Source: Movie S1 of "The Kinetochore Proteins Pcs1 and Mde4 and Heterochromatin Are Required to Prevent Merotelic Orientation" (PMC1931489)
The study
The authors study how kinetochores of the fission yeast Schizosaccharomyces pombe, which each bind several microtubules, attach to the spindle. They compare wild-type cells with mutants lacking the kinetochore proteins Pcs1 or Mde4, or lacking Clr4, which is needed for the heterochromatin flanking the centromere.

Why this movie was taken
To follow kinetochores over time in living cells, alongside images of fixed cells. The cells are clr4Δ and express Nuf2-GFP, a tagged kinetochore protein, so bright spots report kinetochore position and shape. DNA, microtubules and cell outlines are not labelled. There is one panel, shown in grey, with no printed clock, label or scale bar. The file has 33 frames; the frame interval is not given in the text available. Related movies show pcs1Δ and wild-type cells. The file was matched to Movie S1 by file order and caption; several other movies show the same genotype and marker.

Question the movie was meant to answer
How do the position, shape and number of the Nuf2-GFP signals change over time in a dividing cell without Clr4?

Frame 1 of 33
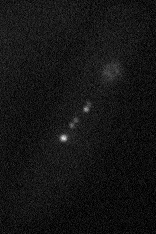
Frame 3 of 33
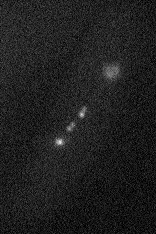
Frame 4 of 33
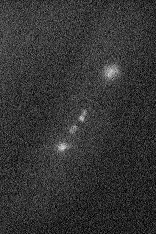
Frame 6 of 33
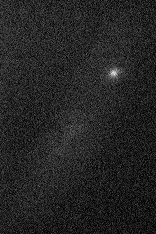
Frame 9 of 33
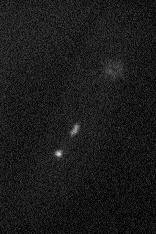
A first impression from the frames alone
Lobe brightness may foretell which pole wins. In frames 1-5 the outer laggard has a bright lobe facing the near pole and a dim one facing the far pole, and it keeps up with the near cluster; the middle pair has more equal lobes and falls behind it. The last laggard repeats this in time: its two lobes are comparable in frames 12-13, the near-facing lobe dominates in 14, only that spot remains in 15, and the fast run follows in 16. Inference: if Nuf2 in each lobe scales with the microtubules held from that side, the lobe ratio could report the tug-of-war before motion reveals the result. In other cells, merotelic movement depends on the ratio of microtubules to each pole. Noise, focus changes and overlap of two kinetochores could mimic the ratio.

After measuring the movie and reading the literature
Brighter kinetochore half sometimes faces winning pole
In four of six split lagging kinetochores one half was brighter for long stretches and faced the pole the chromosome later moved to, but only one case shows this clearly before movement, and brightness did not predict the next step in any of three movies tested.

The reader's own test failed: lobe ratio did not predict the following movement in any of three movies (p 0.30-0.49). What survives is narrower. Of six split laggards in five cells, four carried a directional brightness bias over many frames and all four later moved the favoured way. One without bias also moved to the near pole, and one flipped and was undecided.

The pixel pattern in this movie is real. In frames 1-5 the outer laggard's near-facing lobe is 1.6-2.5 times the far one, the middle pair stays at 0.8-1.25, and the outer laggard keeps pace with the near cluster while the middle pair falls behind. The last laggard goes from 0.65-1.12 in frames 11-13 to 2.4 in frame 14, then one spot, then a run. Movement has begun by frame 14, so brightness does not precede it here. The laggards overlap in frames 7-9. Paths and light shares make it likelier that the equal-lobed middle pair left first and the unequal outer one stalled, lost its bias and arrived last. The published arrows do not settle this.

Two cells give the strong evidence. In one clr4Δ cell the favoured lobe is brighter in 25 of 25 frames, though the pair is already drifting that way. In one pcs1Δ cell it is brighter in 20 of 21, including about six minutes with little net drift; this is the only clear case of bias before movement. Equal-lobed pairs placed on the same backgrounds show no such bias. Against the idea, the pcs1Δ bias fades just as motion begins, a faint clr4Δ cell falls from 18 of 19 frames to 11 of 19 before its final move, and another clr4Δ cell shows nine left-biased frames without moving left.

Seen: unequal halves and their agreement with direction in these few cells. Untested: that brightness reports microtubule number, that each pair is one kinetochore, and whether focus or tilt contributes. Wild type was not opened.

The source explains splitting and release by tension and loss of links to one pole, without lobe measurements in the passages and figures I saw (Figure 6; Figure S8). It is the nearest paper opened; work on microtubule occupancy in human cells is related. Balance of microtubules governing merotelic movement is known to me from memory (Cimini 2004), and key fission yeast papers could not be opened. I call this a small new case of a known idea, worth a larger test of direction and not usable as a speed gauge.

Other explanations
(1) Focus or spindle tilt dims one half (0.2). For: single images, focus swings, far pole defocused in the main movie. Against: both poles are mostly in focus in mmc5 and in mmc7 before the run. (2) Light from the nearer cluster or fit bias (0.05). For: mmc4 laggard always nearer the favoured pole. Against: mmc5 and mmc7 biases start near mid-spindle and the equal-lobe control is unbiased. (3) Two adjacent chromatids of unequal brightness (0.1). For: not excluded for any single pair. Against: the source's DNA measurements favour single chromatids; pairs become one spot. (4) Chance agreement (0.2): four biased laggards, frames within a movie not independent, windows chosen after looking. (5) Brightness accompanies movement rather than precedes it (0.05). For: frame 14 of the main movie, drift in mmc5. Against: mmc7 frames 14-25.

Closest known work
Nearest opened: PMC1931489 (source; keyword passages): same movies, splitting and release explained by tension and microtubule loss. Left as new: a measured lobe-brightness bias and its agreement with direction in 4 of 4 biased laggards. PMC5966435 (passages): in human cells fewer kinetochore microtubules mean more merotelic laggards and slower anaphase A; same force-number idea, no lobe brightness in the passages. PMC5372008 (passages): review, merotelic chromosomes lag. PMC7101234 (abstract only): tug of war on a lagging X in worm meiosis. From memory, not opened: Cimini 2004 (microtubule ratio and merotelic movement; cited), Courtheoux 2009, Gay 2012. Searches did not return them, and guessed ids failed, so prior reporting there cannot be excluded.

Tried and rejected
Next-step velocity prediction: none at lag 1, lag 0 or over 3 frames in 3 movies. Absolute brightness across frames: rejected, frames are rescaled. Overtaking link in the main movie: disfavoured, not excluded. mmc4 after frame 42: lobes too faint. mmc5 frames 28-31: two-spot fit degenerate (single spot). mmc3: not fitted. mmc6: bias flips, fate unresolved. Wild type: not opened. Equal-lobe control was not run for mmc4 or the main movie.

